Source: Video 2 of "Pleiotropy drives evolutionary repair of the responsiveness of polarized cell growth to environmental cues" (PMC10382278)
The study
The authors work with budding yeast (Saccharomyces cerevisiae, W303 background, haploid) lacking two genes, BEM3 and NRP1, a combination already known to disturb cell polarity establishment in ordinary growth. They compare wild-type, mutant and laboratory-evolved strains before and after a change of carbon source.

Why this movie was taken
To watch individual cells when glucose is replaced by ethanol, imitating the diauxic shift. Cells are held in a microfluidic chamber under constant flow, in synthetic complete medium with 2% glucose, switched to 3% ethanol after 8 h of imaging (480 min). It is a single brightfield panel (60x objective); there are no fluorescent markers. The printed clock runs from 0 to 2700 min, about 20 min per movie frame. Scale bar 10 µm. The file has no descriptive caption; from file order it is probably the unevolved bem3Δ nrp1Δ double mutant, but an evolved line derived from it cannot be excluded.

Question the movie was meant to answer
How do cell growth, shape, size and budding compare before and after the switch from glucose to ethanol?

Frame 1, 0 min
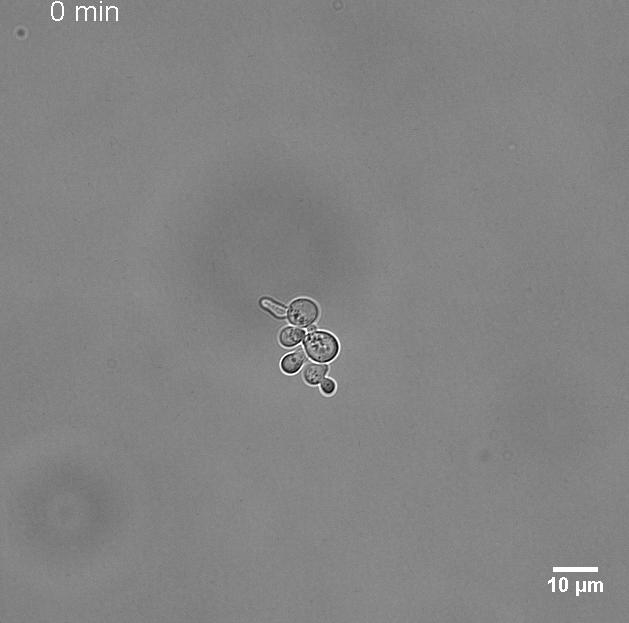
A small clonal cluster of budding yeast is growing on glucose, each cell multiplying by building a daughter at one chosen spot. From other work, that spot is set by the GTPase Cdc42, which gathers into a single cortical patch and directs actin cables and secretory vesicles there. New membrane and wall go first to the bud tip, then over the whole bud, before septins and cytokinesis split the pair. Bem3 is a GAP that turns Cdc42 off, and Nrp1 is a putative RNA-binding protein of unclear function. Without both, cells probably polarise less reliably and may keep enlarging while they wait to bud. Glucose feeds rapid fermentation, whereas ethanol must be respired and forces gluconeogenesis, so the switch at 480 min tests whether polarity and growth depend on carbon source.

The cluster is already polarising, but unevenly. Its bodies range from about 4 to 7.5 µm across, and the largest round cells would fit delayed budding or simply older mothers. A low cell carries a compact bud, and a tiny one seems to emerge between the two largest cells. The uppermost cell bears a narrow, roughly 6 µm projection, suggesting prolonged tip growth. Pear-shaped neighbours also hint at poorly confined growth. Granules and vacuoles give the internal texture, but viability and division rate need later frames.

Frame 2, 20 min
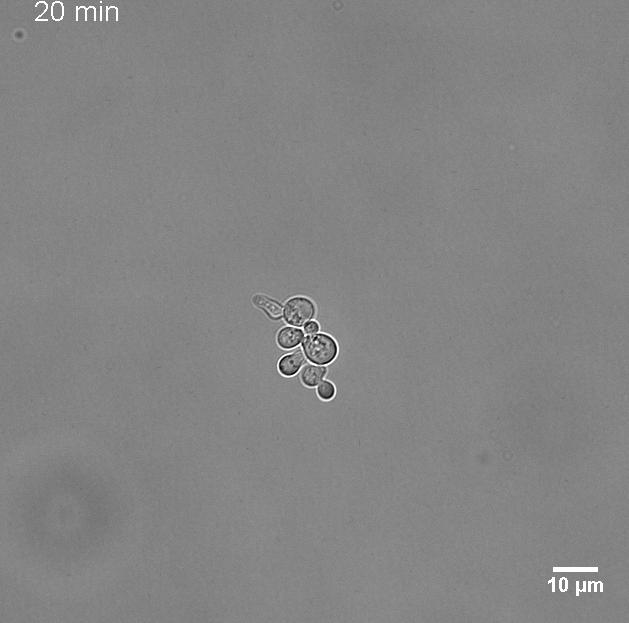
Two cells are now putting their growth into buds while their mothers barely change, as expected once Cdc42 has fixed a site and actin cables carry secretory vesicles into the bud. The tiny body between the two largest cells swells from just under 2 µm to about 3 µm, confirming it as a new bud. Its parent is probably the biggest cell, though the contact is ambiguous. The low bud rounds up from about 3.3 to 4 µm, roughly doubling its volume. So at least these cells can polarise and grow on glucose; any defect probably affects how reliably or when a site is chosen.

The narrow projection lengthens only slightly, if at all, and its shifted focus makes that uncertain. It may be a slow bud or an elongated daughter already separated, so sustained tip growth is unproven. The pear-shaped cells hold their outlines, which suggests set wall shapes rather than active growth. No cell visibly separates.

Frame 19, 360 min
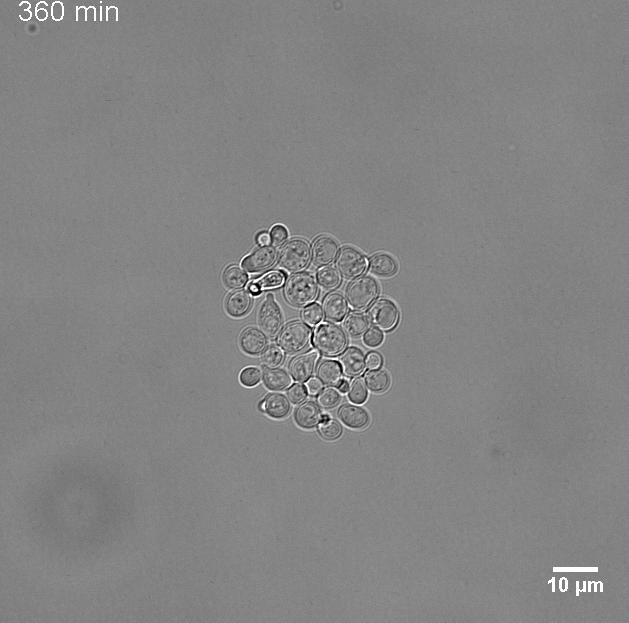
The cells are proliferating on glucose through repeated polarisation, budding and separation, so losing these genes (if this is the unevolved mutant) does not block polarity. About eight visible bodies become roughly 40 in 340 min, a mean doubling near 2.4 h. That is slower than usual for wild type in glucose, though overlapping cells make the count approximate. The largest founders keep making daughters without much further enlargement.

The narrow projection proves to be a viable cell. It thickens, then makes two successive buds at its far end, so its slow start was not arrest. The large upper cell next to it makes another elongated bud, which fits prolonged Cdc42-directed tip growth before the switch to growth over the whole bud. Most other daughters round up, so the shape control fails only sometimes.

Between 300 and 360 min the twice-budded elongated cell shrinks and turns highly refractile, probably from death with loss of turgor. Its daughters stay intact. Ethanol has not yet arrived, so it cannot be the cause.

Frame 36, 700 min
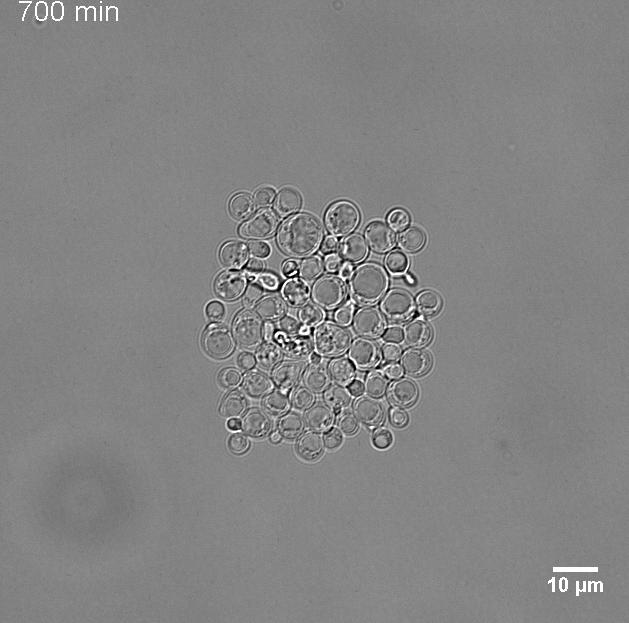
Removing glucose stops the colony almost at once: cells expand and bud until 480 min, then hold nearly the same size and arrangement through 700 min, with small buds left unenlarged. In other yeast studies, abrupt glucose loss lowers TORC1 signalling, arrests translation and spreads actin patches into the mother, although live cells keep their actin cables (PMC5349148). Respiratory and gluconeogenic genes must also be derepressed through Snf1, so this is probably a metabolic lag, which wild type could share.

Inside the arrested cells, the mottled contents often give way to one large smooth compartment with cytoplasm pushed to a rim, probably vacuole fusion, a known starvation response (PMC11062380). The uppermost of the original cells instead shrinks from about 7.5 to 6.3 µm by 600 min and fills with dense granules, suggesting water loss or failing health.

Earlier, on glucose, another founder had collapsed by 420 min, a second probable death not caused by ethanol. A rounded daughter of the upper founder, born at about 160 min, swelled from about 7.5 µm at 360 min to 10 µm by 480 min with no clear bud, outgrowing its mother. That fits unpolarised growth while budding is delayed.

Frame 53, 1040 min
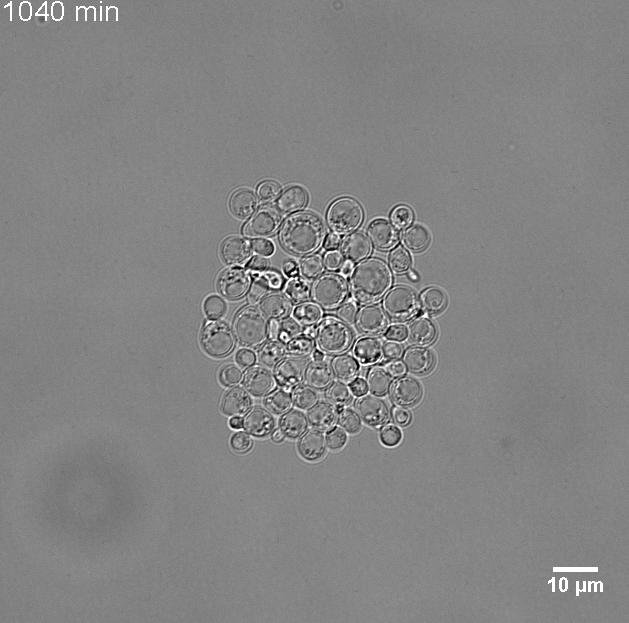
The colony stays almost wholly non-proliferative more than 9 h after glucose was removed. I can identify no clear new bud, and the small attached buds remain stalled. A few small outer cells may have enlarged slightly, one from about 4.5 to 5 µm, and the cluster spreads by only about 2%, so any growth is very slow. This could still be the lag before respiration and gluconeogenesis support biosynthesis, or a more lasting failure to restart polarity; without wild type, the movie cannot separate them.

Inside the cells, reorganisation continues. The 10 µm upper cell replaces its mottled interior with one smooth, probably vacuolar compartment ringed by granules, which may be lipid droplets.

Survival is uneven. A cell on the inner right shrinks from about 7.2 to 6.5 µm and turns dense and granular between 820 and 880 min, and a smaller central cell becomes more refractile later. A small outer cell abruptly becomes lemon-shaped and less refractile by 820 min. These suggest failing cells, though without a viability marker death is unproven.

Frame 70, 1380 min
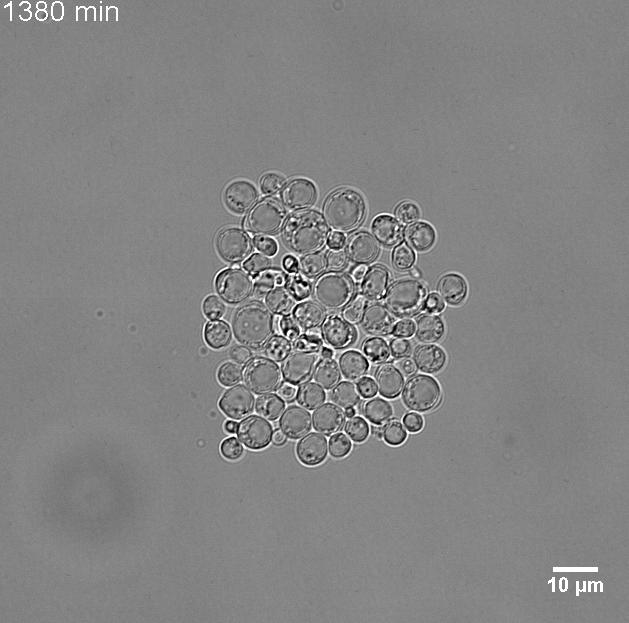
Growth resumes in part of the colony from about 1140 min, but mostly as swelling rather than budding. Many survivors enlarge slowly and nearly evenly: a large upper cell goes from about 8 to 9.4 µm, a lower-right one from 7.2 to 8.4 µm, and several upper-left neighbours gain roughly 1 µm. This supports a long metabolic lag that is now easing, with respiration of ethanol probably supporting synthesis, although vacuole expansion may supply much of the volume. Cells that enlarge without budding could be waiting in G1 or failing to focus Cdc42 into one patch; brightfield cannot say which.

One exception may be a body, now about 4 µm, that emerges between two right-edge cells after 1200 min as the outer one is displaced. It rises where a small dark wedge had lain throughout the arrest, so it could be a bud stalled by the switch that has resumed growth, or a hidden cell coming into view.

Failure continues alongside growth. A large inner cell (about 9.4 µm) abruptly shrinks and deforms by 1120 min, and a granular central cell contracts by 1260. A left-edge cell turns highly refractile at 1320, then shrinks from about 7.7 to 6 µm, suggesting turgor loss and probable death.

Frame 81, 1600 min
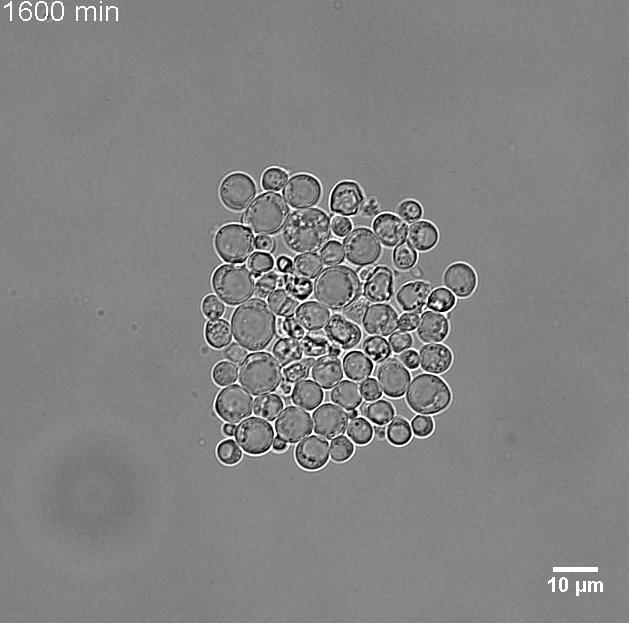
Growth on ethanol continues as swelling, but some of the most enlarged cells now fail, so gaining volume does not ensure a division. The upper cell I reported at about 9.4 µm shrinks to about 7 µm by 1420 min, becomes angular and leaves granular debris beside it. That suggests its wall or membrane ruptured under turgor and released cytoplasm. A lower central cell collapses from about 7.5 µm into a small granular remnant between 1480 and 1520.

The questionable body between the right-edge cells enlarges to roughly 5.5 µm and pushes its outer neighbour away, so it was probably a true bud. Bud growth therefore remains possible on ethanol, but if this bud was only stalled since the switch, it does not show that a new site can be chosen. Between 1520 and 1560 its likely mother shrinks as it turns refractile. Their joint failure would fit a still-shared cytoplasm, though this is a guess.

Survivors keep enlarging, including the lower-right cell (8.4 to about 9.5 µm) and a large left cell now about 11 µm long. Elsewhere I see no clear new bud, consistent with growth outrunning polarisation or cell-cycle entry.

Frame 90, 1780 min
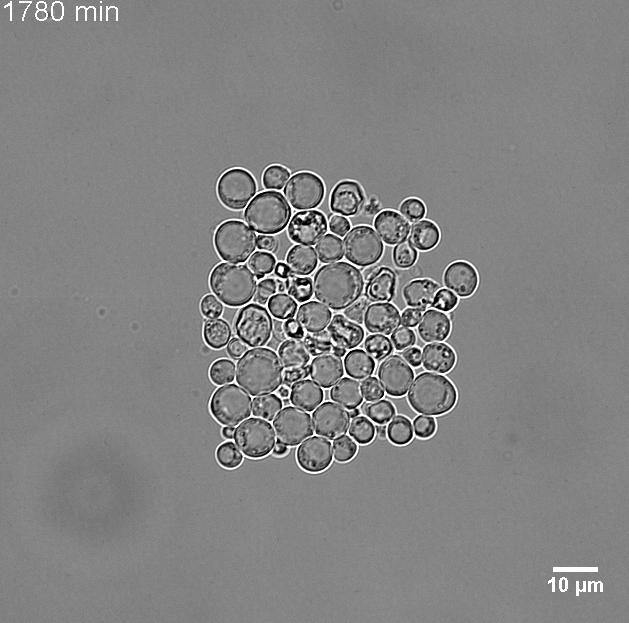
The survivors keep building volume on ethanol without dividing, and two of the very largest cells now lose theirs. The lower-right cell reaches about 10.5 µm, a central cell goes from about 10.3 to 11 µm, and most left-edge cells gain about 0.5 µm. I see no convincing new bud, and the small attached buds stay stalled. Metabolism evidently supports expansion, while budding still lags, through failed Cdc42 focusing or a G1 block.

The two failures differ in tempo. A large upper cell fills with highly refractile granules by 1640 min, then contracts from about 10.3 to 8.5 µm by 1720, suggesting internal breakdown with slower water loss. The 11 µm left cell stays smooth until 1760, then within 20 min shrinks to about 9.7 by 8 µm and wrinkles inside. That speed fits membrane failure, with the turgor-stretched wall recoiling. Oversized cells may be fragile, but death is inferred, and smaller cells failed earlier too.

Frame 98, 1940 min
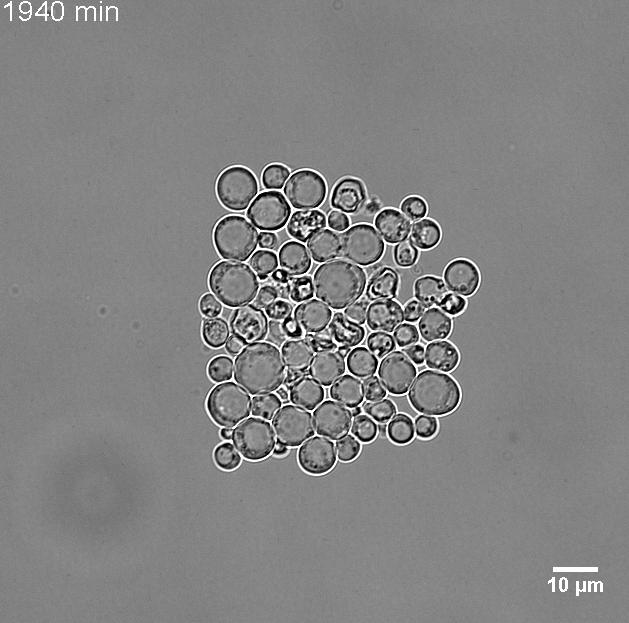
Turgor-bearing survivors keep expanding on ethanol without dividing. The large cell in the lower-left interior swells from about 10.3 to 11.3 µm, the lower-right cell from 10.5 to about 11.2, and the big central cell to about 11.4. I see no convincing new bud and the stalled ones remain small, so biosynthesis or vacuole filling still probably outpaces cell-cycle entry or polarisation.

A smaller upper-interior cell grows from about 6.3 to 7.3 µm and appears to open into its larger neighbour. Until 1800 min each has its own rounded outline; between 1820 and 1860 the boundary between them fades into a band of granules, and one waisted outline encloses both. A mother and stalled bud whose neck is widening would look like this, as would breakdown of a shared wall.

Failed cells no longer resist their neighbours. The granular upper cell flattens from about 7.5 to 6.5 µm in height, its contents less refractile by 1860 min, which strengthens the case for lost turgor and death.

Between 1880 and 1920 min a roughly 6 µm interior cell shrinks slightly and turns granular, so failure does not require great size. A smooth 10 µm upper-left cell contracts to about 9.4 µm by 1860, possibly early water loss, though focus may contribute.

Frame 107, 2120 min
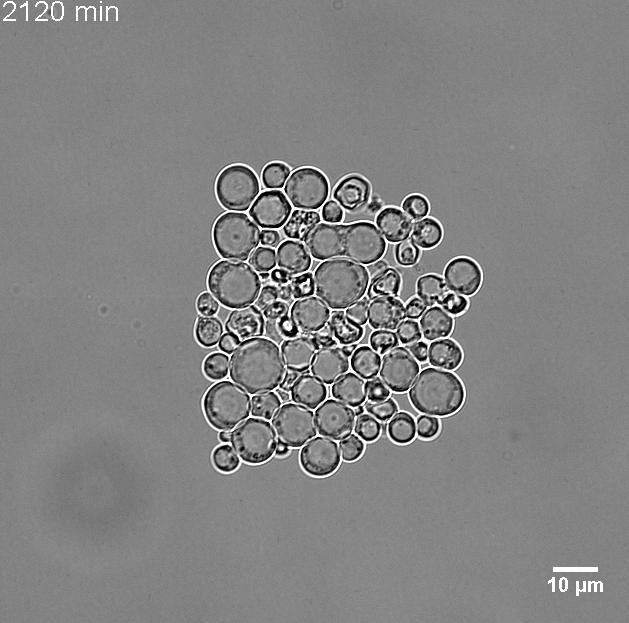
The intact cells go on converting ethanol metabolism into size rather than daughters. The large cells in the lower-left interior and at lower right swell from just over 11 to about 12 µm, while the big central cell gains less. I see no convincing new bud.

The merged pair keeps one waisted outline, and the smaller partner, 7.3 µm before, reaches roughly 8.5 µm. Each half holds its own smooth compartment, probably a vacuole, with granules between them and little visible wall. They may be a mother and bud joined by an unusually wide neck, as loosely confined polarity or septin assembly could give. Because both had separate rounded outlines earlier, the connection has either widened with swelling or formed by loss of wall; two tightly pressed cells remain possible.

The upper-left cell I suspected of losing water becomes hexagonal, about 9 µm across, as if moulded by firmer neighbours, which supports lost turgor. The granular dead-looking cell nearby shrivels as the pair expands against it. By 2120 min a cell of only about 5 µm at lower right turns abruptly refractile, so giant size cannot be the sole cause of failure.

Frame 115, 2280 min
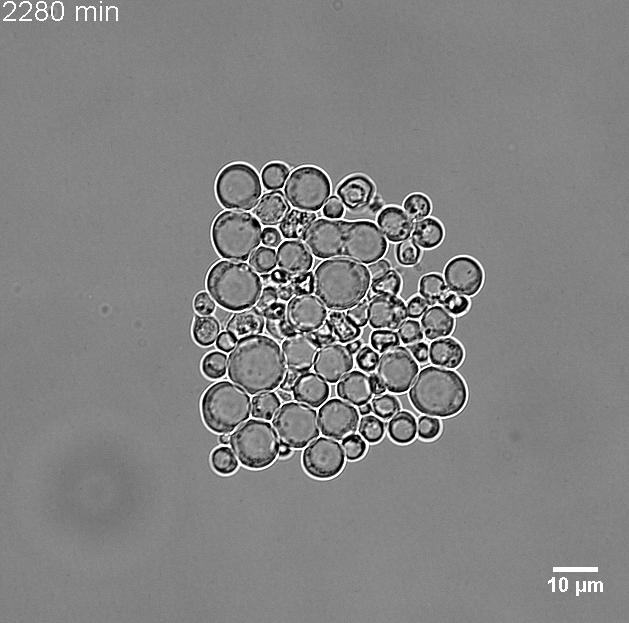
Survivors keep swelling on ethanol without dividing, at about the same slow pace as before, while cells already in trouble now fail. The giants in the lower-left interior and at lower right gain only about 0.3 to 0.7 µm, reaching roughly 13 and 12 µm, and I see no convincing new bud.

The hexagonal upper-left cell drops from about 9 to 7.3 µm within 20 min of 2120 and turns granular, then stays that size. Slow softening followed by abrupt collapse suggests gradual turgor loss ending in membrane failure. A cell of about 6.5 µm in the lower interior contracts to roughly 5 µm between 2180 and 2220, becoming dense. The small cell that turned refractile at lower right shrivels to a sliver by 2260, strengthening the case for its death; the flattened neighbour below rounds up, probably as pressure eases.

The waisted pair keeps its shape, with granules at the junction and still no clear wall. That remains compatible with a wide neck and stalled cytokinesis, but brightfield cannot establish shared cytoplasm.

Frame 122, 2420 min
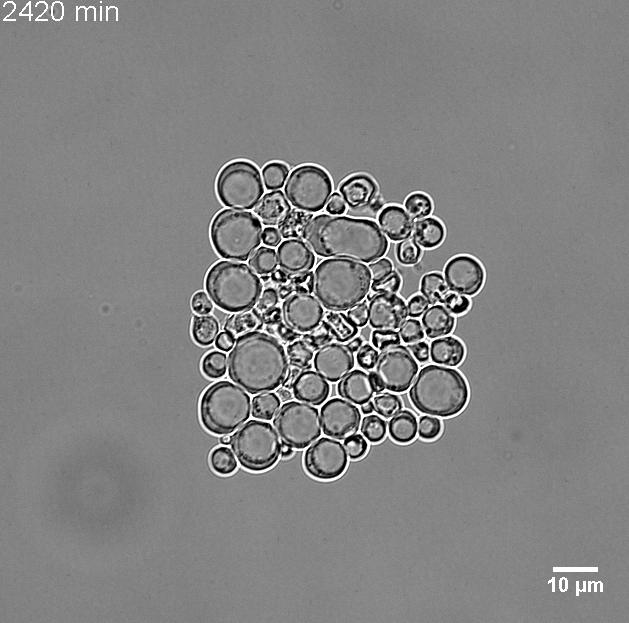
The waisted pair now behaves like one cell, with its two smooth compartments, probably vacuoles, joining into one. They stay separate through 2380 min, with granules at the junction, become a single dumbbell by 2400, and by 2420 round into a compartment about 14 µm long, pushing granular cytoplasm to one end. The whole body, about 18 µm long, also loses its waist. Fusion without an intervening wall strongly supports a shared cytoplasm. The pair's two outlines had merged between 1820 and 1860 min, so the cytoplasm may have been open for some 9 h before the vacuoles joined. A mother and bud with failed cytokinesis, whose neck widened as both swelled, would explain this; breakdown of a thin septum is another possibility. Loss of a septin or chitin collar at the neck might have released the waist, but that is a guess.

A smooth interior cell beside the lower-left giant shrinks from about 7.5 to 6 µm between 2300 and 2320 min and later turns granular, another probable loss of turgor. The giants gain at most about 0.5 µm, and I see no convincing new bud, so slow swelling still replaces division.

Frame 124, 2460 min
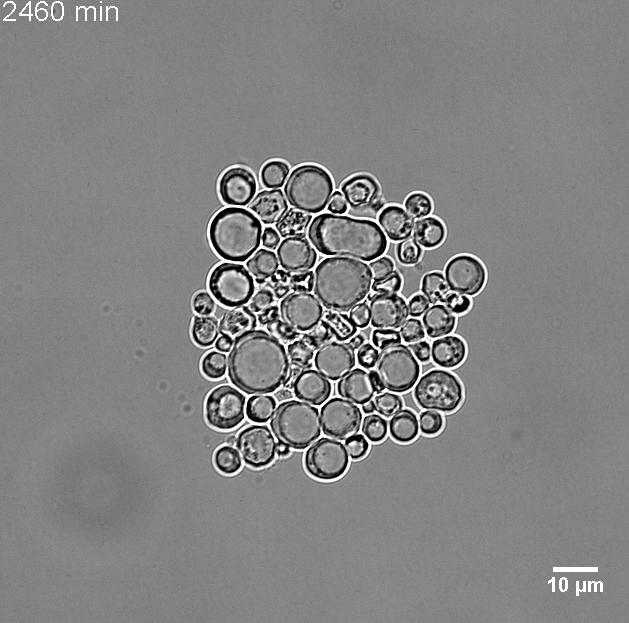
The oversized survivors are now failing in a burst: five large cells, all at the colony edge, lose volume within 40 min. By 2440 min the topmost left cell contracts from about 10.3 to 8 µm, a left-edge neighbour from about 12 to 9.7 µm, and a bottom-left cell turns granular at about 9 µm. The lower-left cell and the lower-right giant, which grew to about 12.5 µm, stay smooth until 2440, then are granular and smaller by 2460. A 20% fall in diameter means roughly half the volume is gone, fitting sudden water loss as the stretched wall recoils. Large size may predispose cells to this, but clustering at the edge could also reflect a change in flow or medium.

The fused pair shortens from about 18 to 17 µm, gains a strongly refractile rim and looks slightly waisted again, so it may be losing turgor too. Another left-edge giant becomes rimmed without shrinking, while the lower-left interior giant stays intact at about 14 µm. I see no convincing new bud.

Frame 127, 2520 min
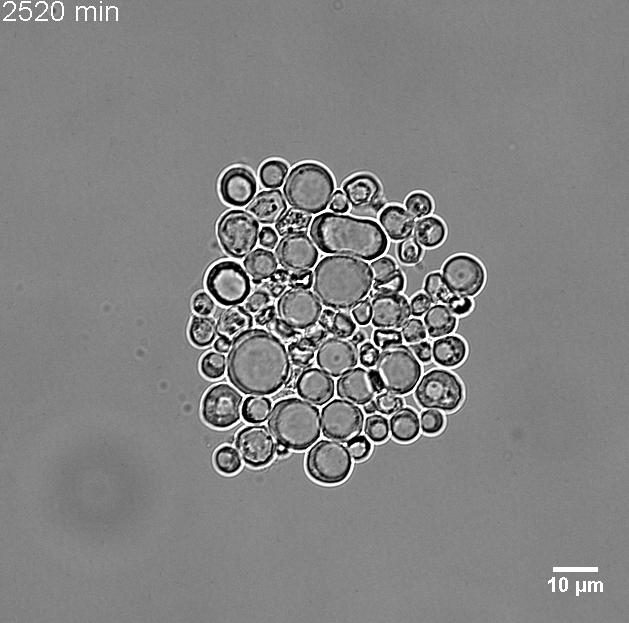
The burst of failures slows but extends to one more edge giant, while intact cells start to swell faster. In 60 min the large upper cell goes from about 10.7 to 11.4 µm, a bottom-edge cell from 9.5 to 10 µm and the right-edge cell from 8.9 to 9.5 µm; each had needed two to three hours or more for a similar gain. Something in their metabolism or medium has probably changed, perhaps the same change that felled the edge cells, but the movie reports neither.

The left-edge cell that had become rimmed stays smooth and nearly 12 µm wide through 2500 min, then by 2520 is granular and only about 9 by 10 µm. Here a refractile rim preceded collapse by roughly an hour, so the rim probably marks early stress in the cytoplasm; the sudden step then fits loss of membrane integrity, with the vacuole breaking down too.

A rim does not set a fixed timetable. The fused pair holds at about 17 µm with its large compartment intact. Two cells that shrank earlier on the left also keep smooth centres, suggesting that water loss need not destroy the vacuole at once.

Small dark particles shift within several smooth compartments, consistent with granules drifting in fluid vacuoles. I see no convincing new bud.

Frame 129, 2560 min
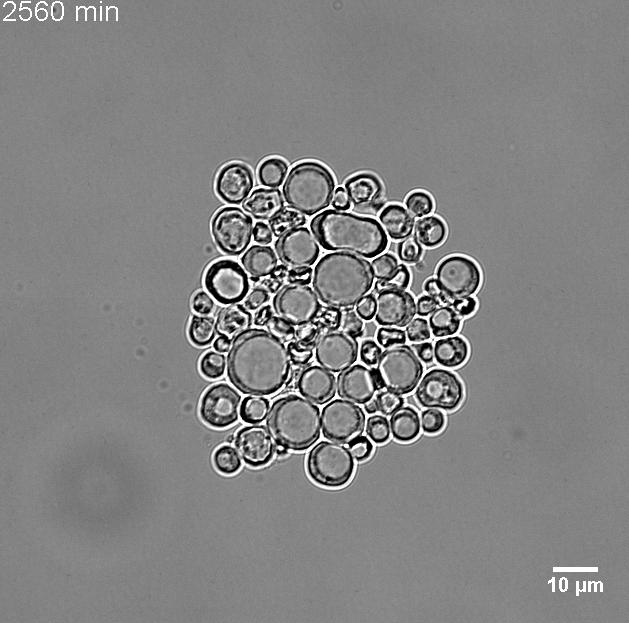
Water loss and vacuole breakdown prove to be separate steps in one failing cell. The topmost left cell, which had contracted to about 8 µm by 2440 min, still holds one smooth compartment at 2520. That compartment becomes dented by 2540, and by 2560 the cell is granular throughout, though its outline barely shrinks further. Its vacuole therefore probably stayed intact for about 80 to 100 min after turgor fell, then collapsed and mixed with the cytoplasm. Released vacuolar proteases and acid would make recovery unlikely, but brightfield shows neither. Its shrunken left-edge neighbour keeps its smooth centre and thick refractile rim, apparently still at the earlier stage.

A dead-looking cell is being crushed at the right edge. The likely mother of the earlier right-edge bud, collapsed since about 1600 min, narrows from roughly 6 µm long to about 3 µm as the turgid outer cell swells to nearly 10 µm and moves over it. A cell without turgor cannot hold its space.

The fused pair holds near 17 µm, and I see no convincing new bud. Intact cells keep swelling quickly: the bottom-edge cell gains about 0.5 µm and a large cell near the bottom about 0.7 µm in 40 min. Fast expansion of some cells and failure of others therefore run side by side.

